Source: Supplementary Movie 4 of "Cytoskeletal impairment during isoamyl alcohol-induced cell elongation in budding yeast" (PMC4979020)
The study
The authors grow haploid Saccharomyces cerevisiae with or without isoamyl alcohol (IAA), a fusel alcohol known to induce pseudohyphal growth, and follow microtubules, actin and the proteins associated with them.

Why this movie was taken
It is one of a pair, with and without IAA, following Bud6, an actin-binding protein, in single living cells. Strain EY0986/GFP-Bud6; the grey-scale signal is GFP-Bud6 fluorescence. Cells were pre-grown for 16 h with or without 0.5% IAA, then filmed on YPD agar with or without 1% IAA. Which condition this file shows is unsure: the supplement lists Movie 4 as without IAA, but the paper's use of the neighbouring movies and the long cell outline in the first frame suggest with IAA. Single panel, one image every 2 min, printed clock 0 to 198 min. No scale bar is visible in the frames supplied.

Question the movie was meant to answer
Where in the cell is GFP-Bud6 found over time, and does its location change, and when?

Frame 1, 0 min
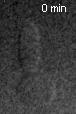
The system is a budding yeast cell that builds a daughter by directing secretion to a small patch of its cortex. Bud6 belongs to the polarisome there: it binds actin monomers and helps the formin Bni1 nucleate actin cables, the tracks along which myosin V carries vesicles to the growth site. It also binds the microtubule plus-end protein Bim1, linking polarity to spindle positioning. In ordinary yeast cycles, polarisome proteins such as Bud6 mark the bud tip after emergence, fade while the bud grows all over, and reappear at the neck at the onset of cytokinesis (PMC6737964). Isoamyl alcohol favours long, pseudohypha-like cells, so the experiment asks whether Bud6 stays at the tip, moves to the neck or disperses, and when.

At the start, the cell has already grown along one axis: a long, narrow compartment with a rounded far end adjoins a wider, fainter body, and the constriction between them is probably a bud neck. That shape fits IAA exposure but cannot establish the condition. GFP-Bud6 is barely above background, with no convincing cap at the tip or band at the constriction. The compartment's one bright flank is matched by a dark opposite flank, so it is probably an optical edge and not Bud6. Bud6 is therefore either dispersed between episodes of polarised assembly, or concentrated too weakly or out of focus to detect; one frame cannot separate these, nor fix the cell-cycle stage.

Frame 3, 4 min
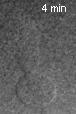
Bud6 shows no compact assembly at the cortex in these four minutes: no cap appears at the far end of the long compartment and no band at the presumed neck. The field brightens outside the cell as well as within it, so this is not evidence of Bud6 synthesis or recruitment. The cell probably holds most of its Bud6 dispersed or in clusters too weak to detect, although a polarisome out of focus remains possible.

The wider body now shows a rounded outline, supporting the reading of a round cell, probably the mother, joined to a long bud or daughter. Its rim is dark on one side and bright on the opposite side, as the long compartment's flanks are, which marks both as optical edges. The long compartment fades from view through focus or contrast; nothing indicates that it shrank or detached.

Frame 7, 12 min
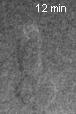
The cell now holds a loose pool of Bud6 at the far end of its long compartment. A faint, broad haze fills that end from 6 min, is patchier at 8 min, and by 12 min covers more of the tip than at any earlier time. It stands above anything in the surrounding agar, spans the width of the end and lacks the dark partner seen across the long flanks, so it is not easily dismissed as an optical edge. The flanks also become clearer over these minutes, so part of the gain is probably focus and recruitment remains likely but unproven. The protein appears spread over or beneath the tip cortex, not packed into the compact polarisome cap expected during strongly focused growth.

The tip does not measurably advance within these minutes, and no band forms at the presumed neck, so neither elongation nor a shift of Bud6 toward division is evident. The long compartment's return confirms that its fading at 4 min was optical.

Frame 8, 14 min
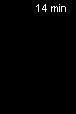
[clock 14 min] The cell's state cannot be read at this time point, because the frame carries no image at all: cell, Bud6 signal and background agar vanish together, leaving only the clock. Loss of Bud6 from the cortex, or even bleaching of GFP, would still leave autofluorescence, the cell's optical edges and camera background, so this is a missed or blank exposure and not dispersal of the protein. The cell presumably carries on as it was at 12 min, since two minutes is short against a budding cycle of well over an hour, although Bud6 itself can redistribute within minutes, so a brief change here would go unseen.

The question of whether the faint haze at the far end of the long compartment is a loose Bud6 pool therefore stays open. The next usable frame should be compared with 12 min, treating this point as missing data and not as zero signal.

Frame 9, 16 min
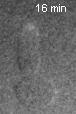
[clock 16 min] The cell probably still keeps a weak Bud6 pool at the far end of its long compartment, and that pool now looks more focused. The signal there is a small patch near the apex, covering roughly half the width of the end, where at 12 min it was a haze across the whole end. A fainter spot sits on the adjoining shoulder, but that is the flank where the bright optical edge falls, so it counts for little.

If the patch is Bud6, clustering at the apex would fit a polarisome beginning to assemble, where Bud6 and Bni1 could nucleate actin cables toward the tip. One noisy frame after a gap cannot separate that from better focus, and persistence over the next frames is the test.

The rounded body has only its paired dark and bright rim, and no band marks the presumed neck. The unchanged outline confirms that the blank at 14 min was missing data.

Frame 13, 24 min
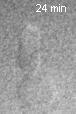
The cell most likely keeps Bud6 at the apex of its long compartment, now with better support: the signal returns at the same end throughout the interval. It does not stay compact, so the patch at 16 min only partly passes the persistence test. It spreads into a faint arc at 18 min, is weak and broad at 20 min, forms its first strong, compact, crescent-like cap at 22 min, then looks broader again at 24 min.

The cap at 22 min follows the curve of the tip, as a cortical polarisome would. The flank's dark edge is also sharper then than at 18 and 20 min, so focus explains part of the apparent assembly, but it is just as sharp at 24 min when the cap is broader. Real exchange of Bud6 at the cortex is possible but not shown. The brightening at 24 min includes the agar, so it does not report more Bud6.

Any tip advance between these frames is too small to resolve. Taken together, though, the long compartment looks a few percent longer from neck to tip than in the first 12 minutes, so slow apical growth may accompany this polarity. No neck band appears, so there is no shift toward division.

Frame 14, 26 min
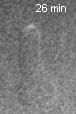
The cell concentrates Bud6 again into a compact patch on the tip cortex of its long compartment, about as strong as the cap at 22 min. Two compact caps at one site within four minutes make a polarisome there likely. The patch covers about half the tip's width, lies slightly toward the side away from the bright flank, and slants along the curve of the end. It stands out although the surrounding agar has darkened, so a general brightening cannot explain it. The flank's dark edge is more diffuse than at 24 min, so sharper focus alone does not account for the cap, though a shift of focal plane toward the patch remains possible.

Two minutes is long enough for Bud6 already in the cell to tighten at the cortex, probably with Bni1, without new synthesis. Such a cluster would be expected to focus actin cables and vesicle delivery on the apex, but neither is labelled here. No neck band appears; persistence of the patch is the next test.

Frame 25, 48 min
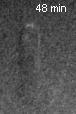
The cell packs the most Bud6 onto its tip cortex at 28 to 34 min, so the 26 min patch passes its persistence test. Bud6 forms a tight bar there at 28 and 30 min, extends faintly onto the adjoining shoulder by 34 min, weakens at 36 and 38 min, is faint and broad from 40 to 44 min, and returns as a compact patch by 48 min, dimmer than the peak. The flanks blur from 40 to 44 min, so defocus probably explains much of that dip. At 46 min the flanks are sharp again but only a thin arc follows the tip, so the cap probably did loosen before regathering.

The long compartment is meanwhile elongating slowly: by the 40s it is roughly 8 to 10% longer from neck to tip than in the first 12 minutes, too gradual to see between neighbouring frames. Apical Bud6 therefore accompanies real tip growth, as expected if it helps Bni1 build cables that bring vesicles there. The pace is slow for a yeast bud, perhaps because fusel alcohols can inhibit translation (shown for isoamyl alcohol in Candida, PMC4444595), if IAA is present. No neck band appears.

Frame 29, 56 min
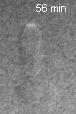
The cell keeps its Bud6 polarisome at the apex throughout these eight minutes, without the deep dip seen around 40 min. Bud6 slants along the tip cortex toward the bright flank at 50 min, blurs somewhat at 52 min, tightens again at 54 min, and by 56 min forms a bar across roughly half the tip, wider and more central than at 48 min. The bar stands out from agar that has also brightened, and the flanks stay comparably sharp, so some local gain is likely, but it does not regain the strength of about 30 min.

Such a site is probably maintained by turnover: Bud6 is carried on secretory vesicles to the neck in ordinary cells (PMC7900418), and similar delivery to the tip would let Bud6 help Bni1 build the cables that guide further secretion. That feedback could hold the site in place while its edges shift, though neither cables nor vesicles are visible here.

The tip remains further from the neck than at the start, by about 8%, with no advance resolvable inside these eight minutes. No neck band forms, so Bud6 marks apical polarity and shows no move toward division.

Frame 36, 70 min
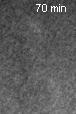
The cell's apical Bud6 polarisome loosens during this interval. Bud6 is still a compact, slanting patch on the tip cortex at 58 min, but a weaker, broader haze at 60 min. By 64 min an arc follows the tip's curve, strongest on the shoulder beside the dark flank. At 66 min the cap is lost to background even though both flanks, the constriction and the rounded body are outlined, so loss of the cell's outline does not explain it. A weak spot and haze reappear in the tip at 68 and 70 min, when the outline blurs, so some Bud6 remains there and may lie in a different focal plane from the cell edge.

Bud6 spreading along the cortex or exchanging into the cytoplasm could produce this within minutes, perhaps as polarised delivery weakens. The compartment has nevertheless gone on lengthening, to roughly 10% beyond its starting length, so slow tip growth does not require a constantly tight cap.

No neck band appears, so weakening at the tip is not yet relocation for division. A compact cap returning in a sharp frame would indicate a temporary lapse.

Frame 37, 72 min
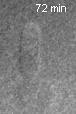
[clock 72 min] The cell still has Bud6 at its apex but has not rebuilt the compact polarisome. With the long compartment's outline clear again, the signal is a faint arc around the tip, brightest near the apex and running down the shoulder into the bright flank. This is the sharp frame I was waiting for, and without a tight cap it favours real loosening since 58 min over defocus alone. The part of the arc that continues the bright flank may be optical edge, so only the apical portion is reasonable evidence for Bud6.

A spread-out pool would be expected if cortical clusters were exchanging faster than delivery and Bni1 binding could concentrate them, but neither is visible here. The agar brightens along with the cell, so Bud6 gain is not shown. The outline's return shows that its loss at 70 min was optical. No band appears at the presumed neck, so Bud6 leaving the tip cap has not detectably gathered there for division.

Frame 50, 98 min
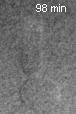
The cell goes through these 26 minutes without a compact Bud6 polarisome at its apex, so the loosening since 58 min now looks sustained and not a brief lapse. A weak, diffuse signal persists in the tip, at roughly a third of its level near 30 min. At 90 min both flanks are crisp, so gross defocus does not easily explain the missing cap. A small spot near the apex at 84 min does not persist, and by 98 min the haze fills the tip without following its cortex. Bud6 has probably spread into the cytoplasm or into small clusters; bleaching could also lower the signal.

The long compartment still elongates: by the end of this interval it is about 15% longer from neck to tip than at the start. Slow apical growth therefore continues with a loose Bud6 pool, perhaps because scattered Bud6 and Bni1 still sustain some cables, or because vesicle delivery persists without a tight polarisome.

The constriction is sharply outlined between the long compartment and the rounded body, strengthening its reading as a bud neck. A faint, broad brightening beside it at 98 min is within noise.

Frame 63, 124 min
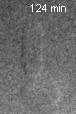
The cell regathers a little Bud6 at its apex and then loses it, while a faint Bud6 signal begins to build at the neck. In the tip, a loose haze at 102 min condenses from 106 min into a small spot that is tightest at 110 min, spreads by 112 min and fades from 114 min. By 120 to 124 min the tip is close to background although the flanks are visible, so gross defocus is a poor explanation. Clusters that form but do not hold would fit weak polarised delivery or weak anchoring.

A diffuse brightening at the neck shows weakly at 110 and 112 min and again at 124 min. No single frame is decisive, but averaged from 110 min on, the neck is brighter than in the first 108 minutes. It has not tightened into a band and adjoins the bright optical edge, so it is best read as a probable early, loose recruitment.

The long compartment reaches about 17% beyond its starting length by 108 to 120 min. Elongation is slowing about when the tip loses its Bud6, which would fit secretion turning away from the apex.

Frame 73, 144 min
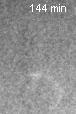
The cell now gathers Bud6 at the neck between the long compartment and the rounded body, the relocation this movie was meant to detect. Bud6 is a faint, broad brightening there until 130 min, is already a compact bar by 132 min and is brightest at 134 min, while the tip has no cap. The bar holds through 140 min, despite darker agar, and is dimmer and more diffuse at 144 min, when the outline also blurs.

Tightening within about two minutes suggests recruitment of existing Bud6, probably onto the septin-bearing neck cortex, after a slower build-up. In ordinary yeast cycles polarisome proteins reappear at the neck at the onset of cytokinesis (PMC6737964), when cables and secretion turn toward the septum; division itself is not visible here. The last weak Bud6 leaves the tip over the preceding 10 to 20 minutes as the neck brightens, so a redistribution of one shared pool is plausible, though the movie cannot trace molecules from one site to the other. The bright bar also argues against bleaching as the main reason for the empty tip. The long compartment no longer clearly elongates.

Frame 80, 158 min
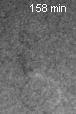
The cell keeps Bud6 at the neck throughout this interval, but the amount there falls. The bar is compact at 146 min, so the dimming at 144 min was not lasting loss, although it does not regain its 134 min brightness. It holds through 152 min, lies obliquely across the constriction and is dimmer at 154 min, then is thin at 156 and 158 min, when its contrast with the agar is roughly half that at 146 min. The dark flank still runs clearly into the neck in these last frames, so gross defocus explains the fading poorly, but bleaching could contribute. What remains merges with the rim of the rounded body and may be partly optical edge.

A neck pool that lasts more than 20 minutes would fit Bud6 supporting cable-guided secretion for septum building, then leaving gradually as the neck machinery is remodelled. Neither septum, actin nor cell separation is visible, so completed division is a guess. No convincing cap returns at the old tip, and no new bud site appears, so repolarisation is not yet detectable.

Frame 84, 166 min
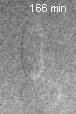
The cell still holds a weakened Bud6 pool at the neck for the first minutes of this interval. A small patch at 160 min becomes a thin, compact bar across the constriction at 162 min, at about the level of 156 and 158 min, so the decline pauses here. The bar is then faint at 164 min, and at 166 min only a diffuse patch remains where the bright flank meets the neck. Both flanks are sharp by then, which makes gross defocus a poor explanation, although some of that patch may be optical edge and bleaching may contribute.

The compact neck pool therefore lasts about 30 minutes from 132 min, fading in steps after 152 min. Bud6 unbinding as the septin-based neck scaffold is remodelled could account for this, but no septins are labelled and separation is not visible. The faint haze in the old tip at 166 min is not a cap, so renewed polarity there is not shown.

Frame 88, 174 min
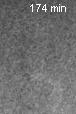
The cell has little concentrated Bud6 left at the neck: no compact bar re-forms in these eight minutes, which supports release after 162 min. The evidence is best from 168 to 172 min, when the flanks of the long compartment are still visible but only a faint smear continues the bright flank into the constriction, and some of that is probably optical edge. At 174 min the outlines dissolve, with a weak, broad patch at the neck. Averaged over the interval, the neck is about a third as bright as at its peak, yet still above its level in the first 100 minutes, so a small remnant probably stays.

Release of Bud6 would fit the end of neck-directed secretion, leaving the protein free for the next polarity site. Haploid yeast commonly rebud beside the old division site, so a lingering patch there could be either remnant or new site; it is too diffuse to tell. No cap forms at the old tip, and neither separation nor a new bud is visible, so repolarisation remains undetected.

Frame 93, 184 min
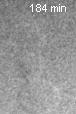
The cell shows no re-formed Bud6 bar at the neck and no new polarity site, so Bud6 is probably mostly dispersed. The weak patch at the neck at 174 min recurs at 176 min and, as a small smudge, at 180 min, and has no compact form at 178 or 184 min. Averaged over these minutes the neck is still brighter than it was before 108 min, so a loose remnant probably lingers there, with some contribution from the adjoining optical edge. The overall brightening by 184 min includes the agar, so it does not report more Bud6.

The rounded body's bright rim flickers no more than it has since the neck bar began to fade, and a small spot on it at 184 min lies on the flank where the optical edge falls, so it is not evidence of a future bud site. A real site should tighten and stay put. The old tip gains no cap, and neither separation nor a bud is visible, so the cell may be between polarity episodes, or its Bud6 too faint to detect after bleaching.

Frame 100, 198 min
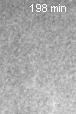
The cell ends the movie with no compact Bud6 site detectable, so it has probably not repolarised in the 36 minutes since the last clear neck bar at 162 min. A loose patch at the constriction recurs at 186, 194 and 198 min, and a thin oblique line lies there at 192 min. The cell shifts steadily along its long axis during these minutes, with long compartment and rounded body moving together, so much of the patch's apparent wandering is the cell's own displacement. Followed with the cell, the neck keeps about a quarter of its peak signal, which fits a weak Bud6 remnant at the old division site plus some optical edge, but not a tight ring or new bud site. The joint movement gives no sign of separation, although drift of the field would look the same.

The rounded body's edge signal stays along its bright rim, as an optical edge would. The tip stays without a cap, while bright agar and fading outlines limit what its absence can prove.

Overall, Bud6 builds at the apex from about 6 min, is capped most clearly from 22 to 58 min and strongest near 30 min, stays there loosely until about 118 min while the long compartment lengthens by about 17%, then occupies the neck from 132 to 162 min before mostly leaving. That order matches the ordinary tip-to-neck cycle; neither cell separation nor the IAA condition is established here.

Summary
A budding yeast cell grows by directing secretion to a cortical patch. From other work, Bud6 helps the formin Bni1 nucleate the actin cables that guide vesicles there. Neither Bni1 nor actin is labelled here. The cell starts with a long compartment, probably a bud, joined to a rounded body, and its Bud6 is barely detectable. A loose apical haze builds from 6 min, tightens into a compact cap at 22 and 26 min and is strongest at 28 to 34 min. The cap weakens around 40 to 46 min, partly through focus, regathers by 48 min, and loosens after 58 min. A weak apical pool stays until about 118 min, with a brief spot at 110 min. Over the same time the long compartment slowly elongates by about 17% from neck to tip, then nearly stops. As the tip empties, Bud6 collects faintly at the presumed neck from about 110 min, forms a compact bar by 132 min, is brightest at 134 min, dims from 154 min and is last compact at 162 min, leaving a faint remnant. This order fits apical growth followed by neck-directed secretion. No cell separation, new bud or stable new polarity site is seen by 198 min.

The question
The movie answers it for this one cell. GFP-Bud6 lies at the tip cortex of the long compartment, as a cap most clearly from 22 to 58 min and loosely until about 118 min, then occupies the presumed neck from 132 to 162 min. The best frames are 22, 30 and 56 min for the tip, 66, 72 and 90 min for loosening, and 132, 134 and 162 min for the neck. The timing is approximate, because the signal is near background, focus and brightness vary, and 14 min is blank. The condition stays uncertain. In the companion movie, labelled with IAA, a round cell makes round buds on an ordinary-looking schedule, which together with the long shape here suggests that the two labels are exchanged, but does not prove it. With one cell per condition, an IAA effect is not shown.

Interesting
1. Elongation nearly stops about when Bud6 leaves the tip and starts to collect at the neck. One shared pool may be redirected when the cell enters mitotic exit. I am fairly sure of the order, less so that the same molecules move. Photoconvertible Bud6, with a spindle and a septin marker in z-stacks, would test it.

2. The tip keeps growing from about 60 to 110 min with only a loose Bud6 pool, so a tight cap may not be needed for slow apical growth. A delay before mitosis could hold the bud in this prolonged apical phase; in other work, mitotic delay produces filamentous growth (PMC2714844). I am fairly sure of the growth, which two measurements agree on, but the cap could be partly out of focus. Labelling Sec4 and actin cables, and tracking the tip with a wall stain, would separate these.

3. Bud6 stays compact at the neck for about 30 min, and no stable new site appears in the following 36 min. In the companion cell the neck signal is distinct for roughly 10 min, a new site appears beside the division site within about 20 min more, and a new bud follows. Septum building could be slow here, or the next G1 long. I am fairly sure of the neck pool, but not of the missing new site, given dim signal and possible bleaching. Myo1, chitin staining and a G1 reporter such as Whi5 would test this.

